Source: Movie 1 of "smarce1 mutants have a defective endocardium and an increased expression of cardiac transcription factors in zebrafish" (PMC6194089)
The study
The authors use CRISPR/Cas9 to make frameshift deletions in zebrafish smarce1, which encodes Smarce1 (BAF57), a subunit of the SWI/SNF (BAF) chromatin-remodelling complexes. They compare homozygous mutants with their siblings, focusing on the heart.

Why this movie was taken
The text cites it for heart morphology at 4 days post-fertilisation and for video imaging of the heart in live embryos. Live embryos were anaesthetised in tricaine and mounted in low-melting agarose. The view is ordinary light microscopy with no fluorescent marker, so colours are natural or from the lighting. Two larvae lie one above the other, heads to the left, in a single panel. They are presumably a normal sibling and a smarce1 mutant, but no label says which is which. The exact age in this clip, frame interval, playback speed and scale are not given, and no clock is printed. Many frames in the file are repeats.

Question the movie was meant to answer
How do the heart's appearance, its beating and the blood circulation compare between the two larvae?

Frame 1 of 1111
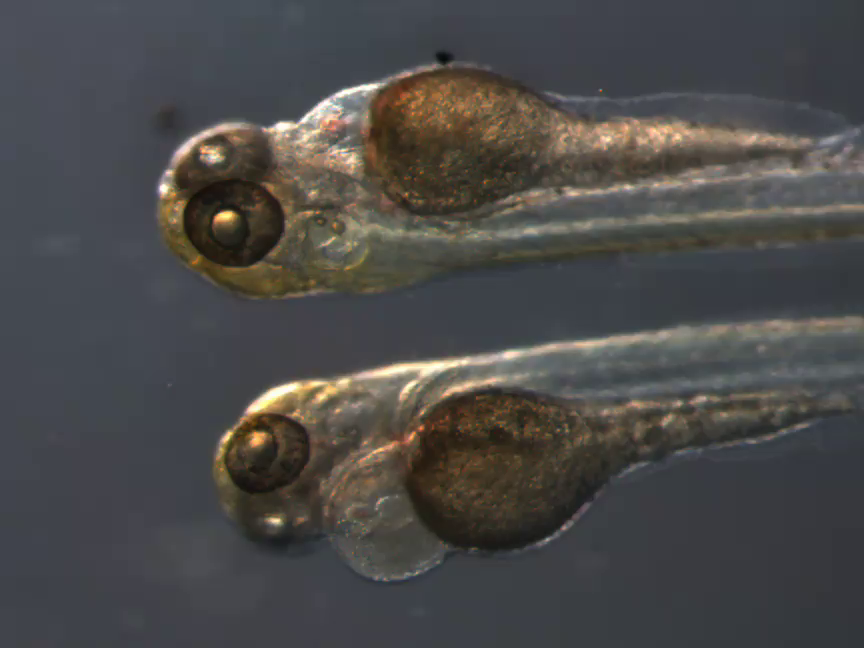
Each larva's heart lies in the pericardial cavity between the head and yolk. In a normal zebrafish, venous blood crosses the yolk into the sinus venosus and atrium, passes the atrioventricular canal into the ventricle, and leaves through the bulbus arteriosus for the arches and body. Looping sets the chambers nearly side by side, and valves keep flow one-way. Smarce1 belongs to the BAF remodelling complexes, which open chromatin for developmental genes, so its loss could disturb chamber formation, looping or contractility. The comparison probes those outcomes; young larvae get enough oxygen by diffusion to survive even with a failing heart.

The upper larva has a compact heart holding a patch of haemoglobin-coloured blood, close beneath a smoothly contoured pericardial wall, and its large eye and otic vesicle with two otoliths look well formed. The lower larva has severe pericardial oedema: fluid balloons the sac below the throat, and only a faint, pale outline of the heart shows within it, with a hint of blood near the front of the yolk. Its eyes and head are also smaller, so it is probably the mutant. Oedema suggests poor pumping or fluid imbalance, but one still frame cannot show beating or flow.

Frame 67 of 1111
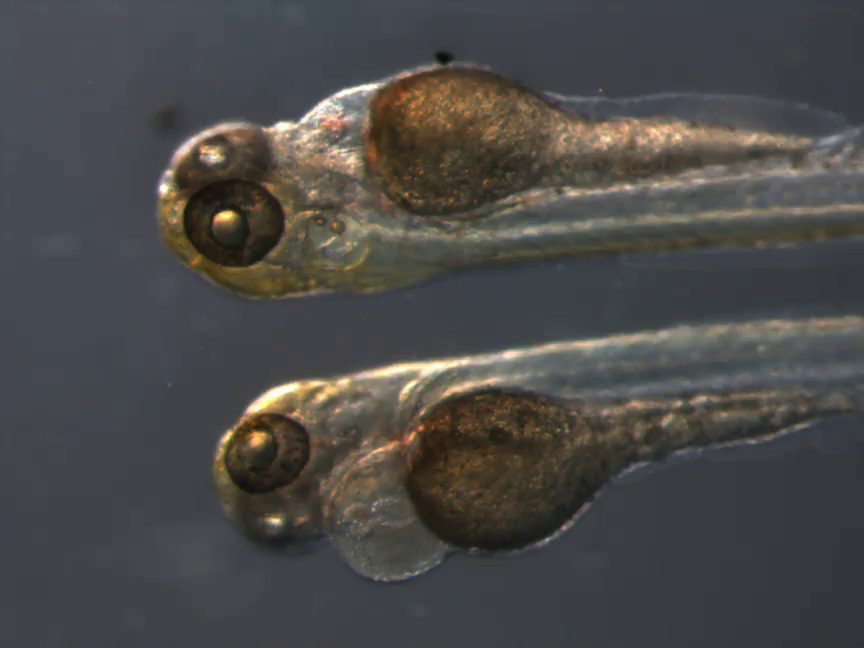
The upper larva's heart is beating. As its chambers fill and empty, the haemoglobin-coloured blood beneath the pericardial wall shrinks from a full patch to a small remnant and then refills, while the eye, ear and yolk beside it stay still. That rules out whole-body movement. Blood reddens the front rim of the yolk just as the patch empties, and the rim fades as the patch refills, which is what you would expect if an inflow chamber and the chamber ahead of it fill in turn. In a normal heart the atrium contracts first and the ventricle follows after a delay at the atrioventricular canal. The patch is therefore probably the ventricle, though the walls between chambers cannot be seen.

In the lower larva, the distended sac keeps its size, but the heart is not arrested. In the first few frames its thin wall relaxes: the bright edge facing the head springs back away from the yolk, then stays still. This is probably the end of a contraction that began before the clip. A little blood remains at the front of the yolk, near where veins enter the heart, with no bolus passing into the chambers. Weak filling and output fit this best.

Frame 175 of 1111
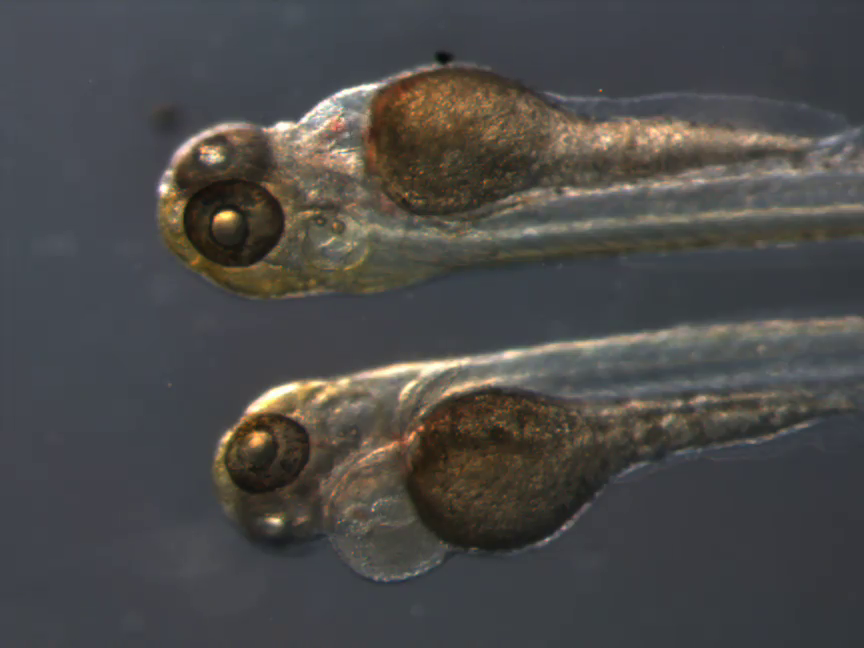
The upper larva's heart completes another fill-and-empty cycle and has begun the next contraction. Blood leaves the chamber quickly, gathers again over several samples into a broad, strongly coloured pool, then shrinks by the current frame to a small spot, while the pericardial wall and neighbouring organs hold their position. This is what a contracting chamber would do. Probably a calcium rise spreading through the coupled cardiomyocytes shortens their sarcomeres together and squeezes most of the blood out, and relaxation then lets the next volume in. The yolk's front rim reddens during each emptying, which again suggests that this chamber is the ventricle.

The lower larva's heart also beats, once, in this interval. The wall of the pale chamber next to the yolk jerks toward the yolk by about a tenth of the chamber's length near frame 139, while its roof bulges slightly, and both return within about 16 frames. The chamber changes shape more than size, and neither its colour nor the streak of blood at the front of the yolk changes with the stroke. The muscle therefore still contracts, but moves no visible blood. Red cells are present near the inflow, so poor filling or a weak stroke fits better than a total lack of them.

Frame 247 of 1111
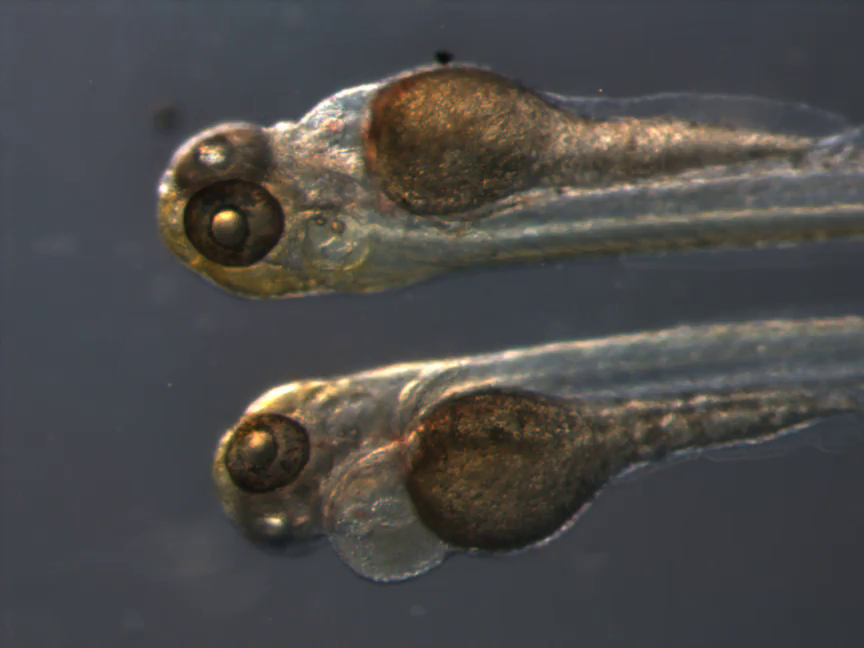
The upper larva's heart keeps pumping. The same spot beneath the pericardial wall refills with haemoglobin-rich blood, from a small patch to a strong, broad one, and then pales again by the current frame while the eye and otoliths stay still. Refilling after each emptying means that venous return is keeping up with output. Blood also colours the front rim of the yolk, where returning blood normally collects before entering the sinus venosus. The rim fades while the patch fills and reddens again as it empties, as inflow and ventricle would if they fill in turn, although flow along the rim cannot be followed here.

The quick drop and slower build recur within this single beat, so they probably reflect rapid ejection followed by slower filling. Hearts of this age usually beat about two to three times per second (PMC7554775), but the clip's true speed is unknown.

The lower larva's heart stays relaxed throughout, with no stroke in a period that holds a whole upper beat. Its oedematous sac and the blood streak at the inflow show no change beyond frame-to-frame flicker. A slow beat as well as weak pumping or blocked inflow could keep output low.

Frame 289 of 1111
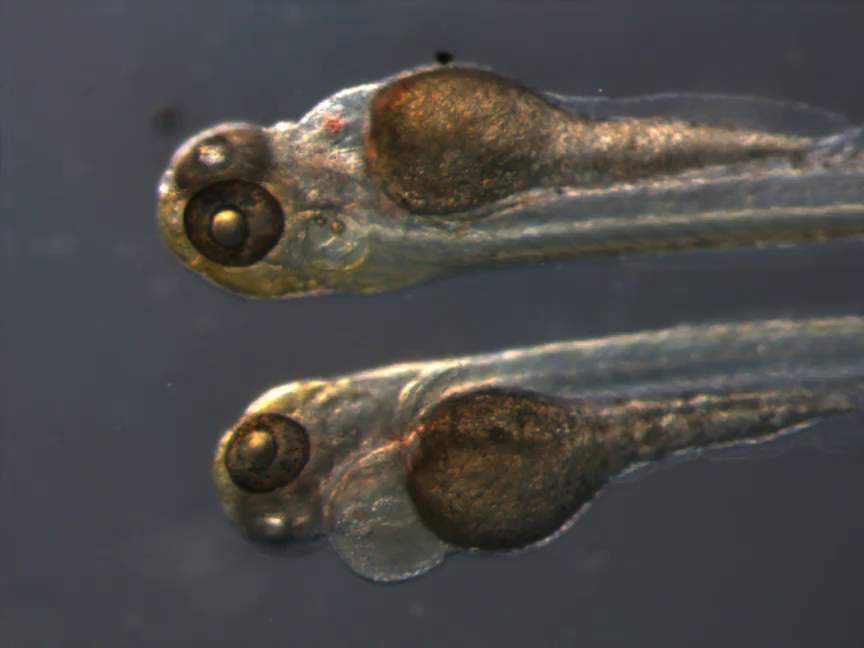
The upper larva's heart refills during this interval. The spot beneath the pericardial wall is nearly bloodless at first, then gains haemoglobin-rich blood and ends as a compact, strongly coloured patch. Over the same interval, the band of blood along the front rim of the yolk goes from dark and broad to thinner and paler. This steady opposite change, within one filling, is what you would expect if blood leaves the inflow side, either the sinus venosus or an atrium lying against the yolk, and enters the next chamber. The patch is therefore probably the ventricle filling in diastole, but no bolus can be followed between the two places.

The lower larva shows no such exchange. Its heart wall stays in the relaxed position, its inflow blood stays in place and its pale outline does not gain colour, so blood is still not visibly entering the chambers.

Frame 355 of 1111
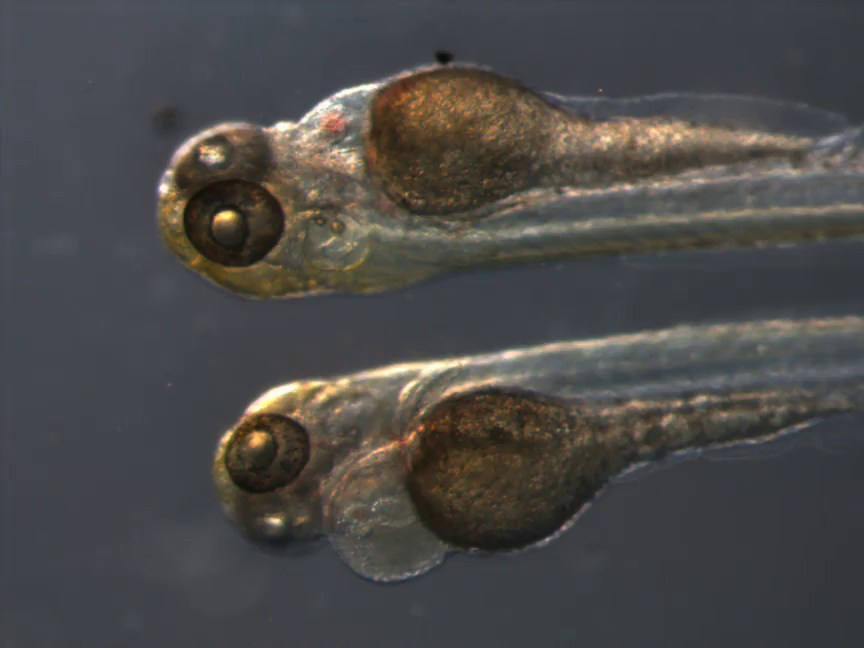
The upper larva's heart empties and refills again. The compact patch of haemoglobin-rich blood shrinks to a small, faint spot, then returns and ends wider and more evenly coloured than at the start. A wider pool in the same place fits a chamber wall relaxing outward to take in blood, probably as calcium is pumped back into the sarcoplasmic reticulum and the cardiomyocytes lengthen. The heart stays compact and refills repeatedly, so venous return is keeping up.

The front rim of the yolk reddens sharply while the patch is nearly empty and fades as it refills. This strengthens the suggestion that the two places exchange blood in opposition, and so that the patch is the ventricle.

The lower larva's heart contracts once, early in the interval. The chamber beside the yolk pulls its head-side wall toward the yolk and rounds up near frame 295, then relaxes within about 16 frames, roughly 156 frames after its previous stroke. The chamber gains no colour and the blood at its inflow does not move. The beat is slow and shallow, so weak filling or output remains the best reading.

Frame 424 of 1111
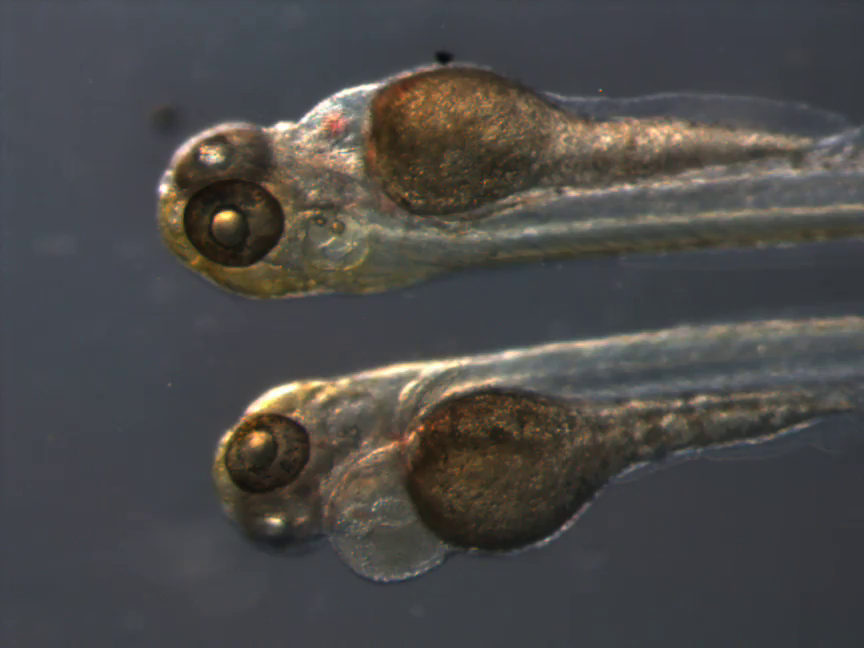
The upper larva's heart ejects and refills once more. Its haemoglobin-rich patch starts full, drops to a faint remnant between one sample and the next, then rebuilds over several samples into a compact, intensely coloured patch. Blood is probably concentrated in the chamber's centre by then. Quick emptying with slower refilling has now recurred, as expected if cardiomyocytes shorten together and the chamber then fills passively and by atrial contraction.

When the patch is nearly empty, the yolk's front rim is clearly redder, and it is duller once the patch is back. This supports alternating inflow and chamber filling.

The lower larva's heart does not contract in this interval, although its neighbour completes a full beat. Its pale outline, inflow blood and oedema do not visibly change, so its failure to show chamber filling persists.

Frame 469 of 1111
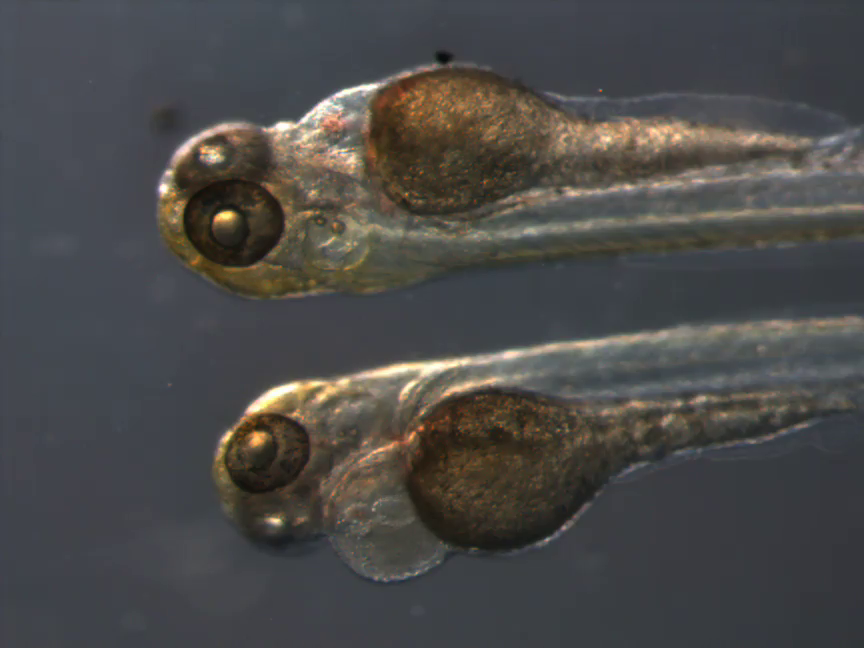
The upper larva's heart goes through another emptying and refilling. Its strongly coloured pool of blood falls to a faint trace within about a dozen frames, then returns over roughly twice that time and ends broader but paler than it began. The same order as before, quick ejection and slower filling, holds again. The paler pool may mean that the chamber holds a thinner layer of red cells, or that blood is spread through a relaxed chamber rather than packed together by contraction. Repeated recovery still shows that venous return keeps supplying this heart.

The lower larva's heart contracts once, near frame 449, while the upper chamber is close to empty. The wall beside the yolk snaps inward from the head side, the chamber rounds up, and it relaxes again within about 16 frames. The inflow streak persists unchanged and no coloured bolus enters the chambers. The muscle is therefore active, but its shallow stroke moves no visible blood, so poor filling or output is still the best-supported reading.

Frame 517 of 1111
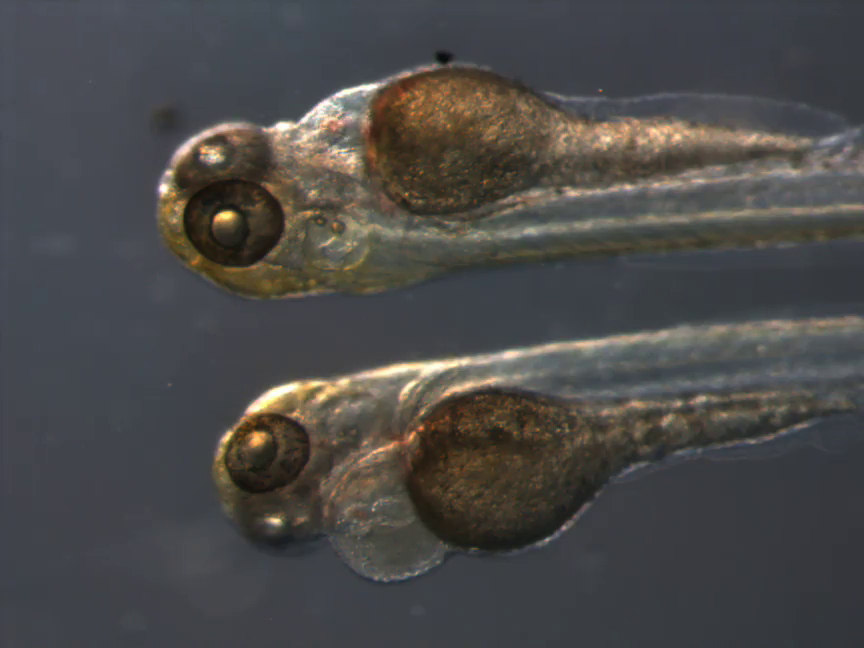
The upper larva's heart holds blood for most of this interval and then empties. Its haemoglobin-rich patch stays visible through several samples, is compact and strongly coloured just before the drop, then falls to a trace and is only a small, pale spot in the current frame. The likely cause is coordinated cardiomyocyte shortening that ejects most of the red cells and leaves a small residual volume, with the first of the next filling now returning. The run of filled samples belongs to one long diastole.

With the patch nearly empty, the yolk's front rim looks darker and fuller. This again shows alternation: while a ventricle contracts, a closed atrioventricular valve would let returning blood collect in the atrium and sinus venosus. The valve itself is not visible.

The lower larva's heart makes no full stroke here. Its wall shifts slightly near frame 489, far less than in a contraction, which may be an incomplete twitch. The inflow blood and oedema persist without visible chamber filling.

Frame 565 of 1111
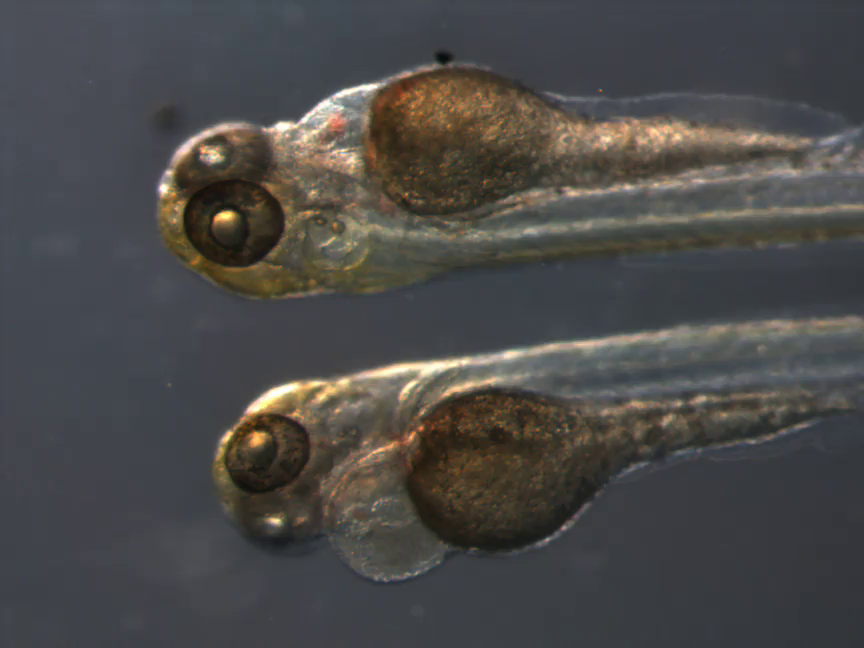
The upper larva's heart refills after the emptying seen last time. Its small, pale remnant of haemoglobin-rich blood becomes a faint ring, then gains colour over several samples to a broad, strong pool, and ends compact but still intensely coloured. The likely cause is cardiomyocyte relaxation letting the chamber take in red cells. Filling takes about 35 frames, much longer than the drop before it. The final narrowing is probably early contraction packing the cells together.

As the patch fills, the pink tinge where the heart meets the yolk fades and the rim beside it looks thinner. That again favours blood passing from the sinus venosus or atrium into this chamber, and supports calling the patch the ventricle, though no bolus is seen crossing.

The lower larva's heart stays relaxed, with no stroke. Its inflow streak and swollen sac persist without visible filling, so its blood still appears held on the venous side.

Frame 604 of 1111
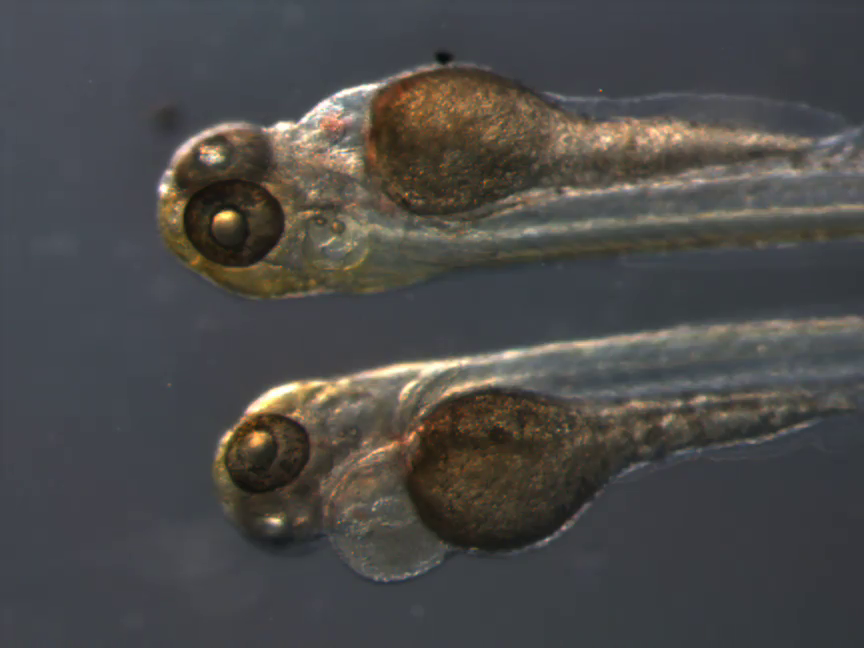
The upper larva's heart empties and refills again. Its compact patch of haemoglobin-rich blood shrinks to a small spot, then returns as a pale-centred ring and ends broader, paler and slightly closer to the head. The ring probably shows red cells spread toward the edges of a relaxing chamber, although light glinting off the curved wall could also pale its centre. The headward shift, with eye and otoliths still, fits the heart wall itself moving as cardiomyocytes lengthen, or blood occupying a different part of the chamber. A faint pink tinge now extends from the patch toward the yolk, possibly blood in the inflow path, but no crossing is seen.

The yolk's front rim reddens while the patch is small and thins again as the patch returns, so this beat also supports alternation and a ventricle filled from the yolk side.

The lower larva's heart stays relaxed, and its inflow blood, pale outline and oedema persist without visible chamber filling.

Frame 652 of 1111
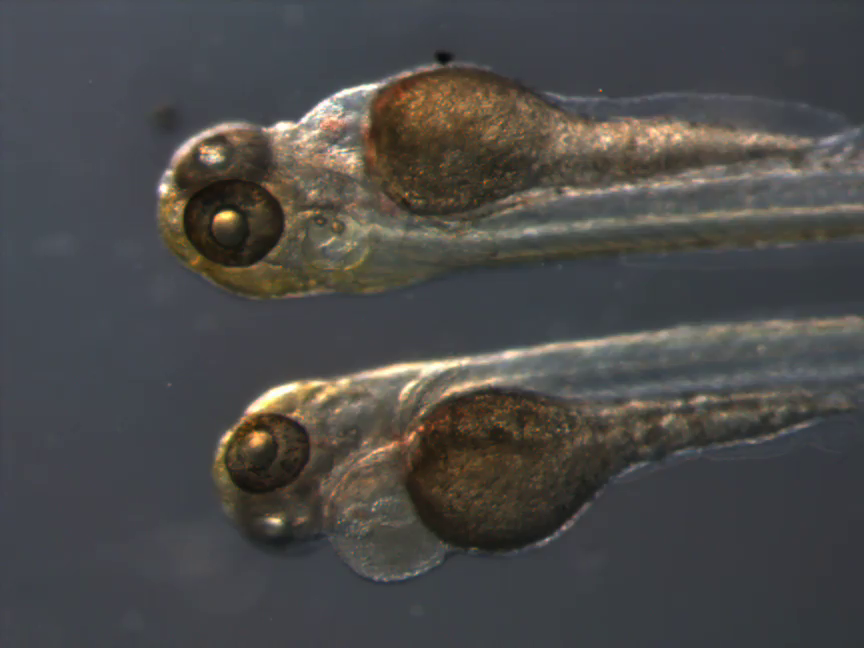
The upper larva's heart runs through filling, emptying and the start of refilling. Its haemoglobin-rich pool first strengthens while still broad, then narrows to a compact, intense spot, fades over the next samples to a small trace, and is now a broader but pale, flattened patch. Narrowing before fading fits cardiomyocytes shortening around the red cells, packing them together as they are pushed out; relaxation would then let a thin layer of blood spread back in. This smooth order supports the early-contraction reading of the compact spot I offered before.

The tissue where the heart meets the yolk is pinker now than at the start, when the patch was fuller, as expected if blood collects on the inflow side while the chamber is emptier.

The lower larva's heart contracts once, near frame 611. Its head-side wall moves toward the yolk, the chamber rounds up, and it relaxes within about 14 frames, some 160 frames after the previous stroke. The inflow streak and oedema do not change with it, and no blood visibly enters or leaves the chamber.

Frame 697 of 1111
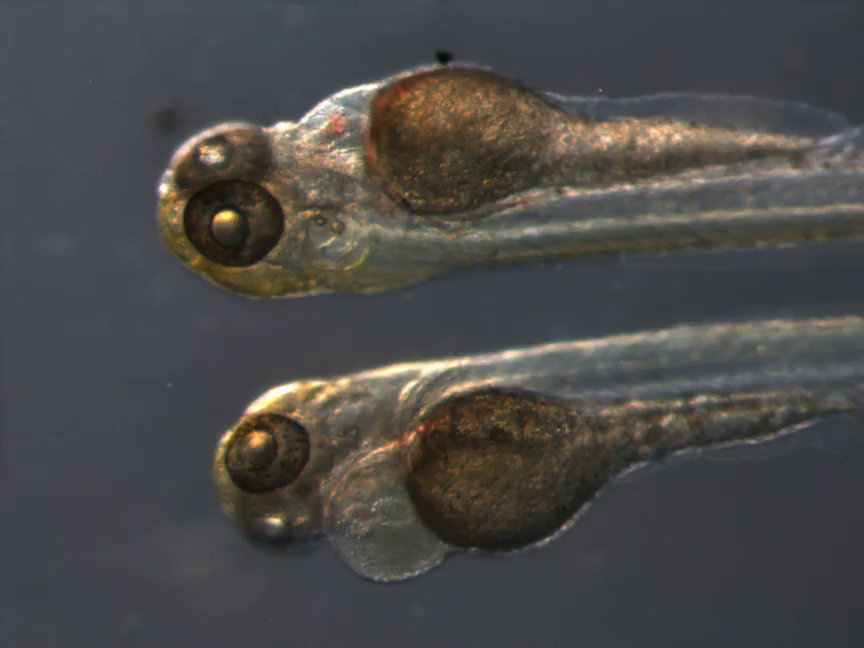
The upper larva's heart refills and then seems to begin contracting. Its pale, flattened layer of haemoglobin-rich blood gains colour over several samples while staying broad, then draws into a narrow, intense patch slightly closer to the yolk, with no near-empty sample between. Relaxing cardiomyocytes probably let red cells in, and shortening ones then gathered them together, as in the narrowing seen last time. The tissue on the head side of the patch is now clear of blood, the reverse of the headward spread I noted when the pool was wide. Either one chamber wall is moving in and out, or the blood now lies in a different, overlapping chamber.

Where the heart meets the yolk, the pink tinge is weaker now that the patch is stronger. This again leans toward blood alternating between inflow and chamber, though no crossing is seen.

The lower larva's inflow streak, pale heart and oedema persist without visible filling.

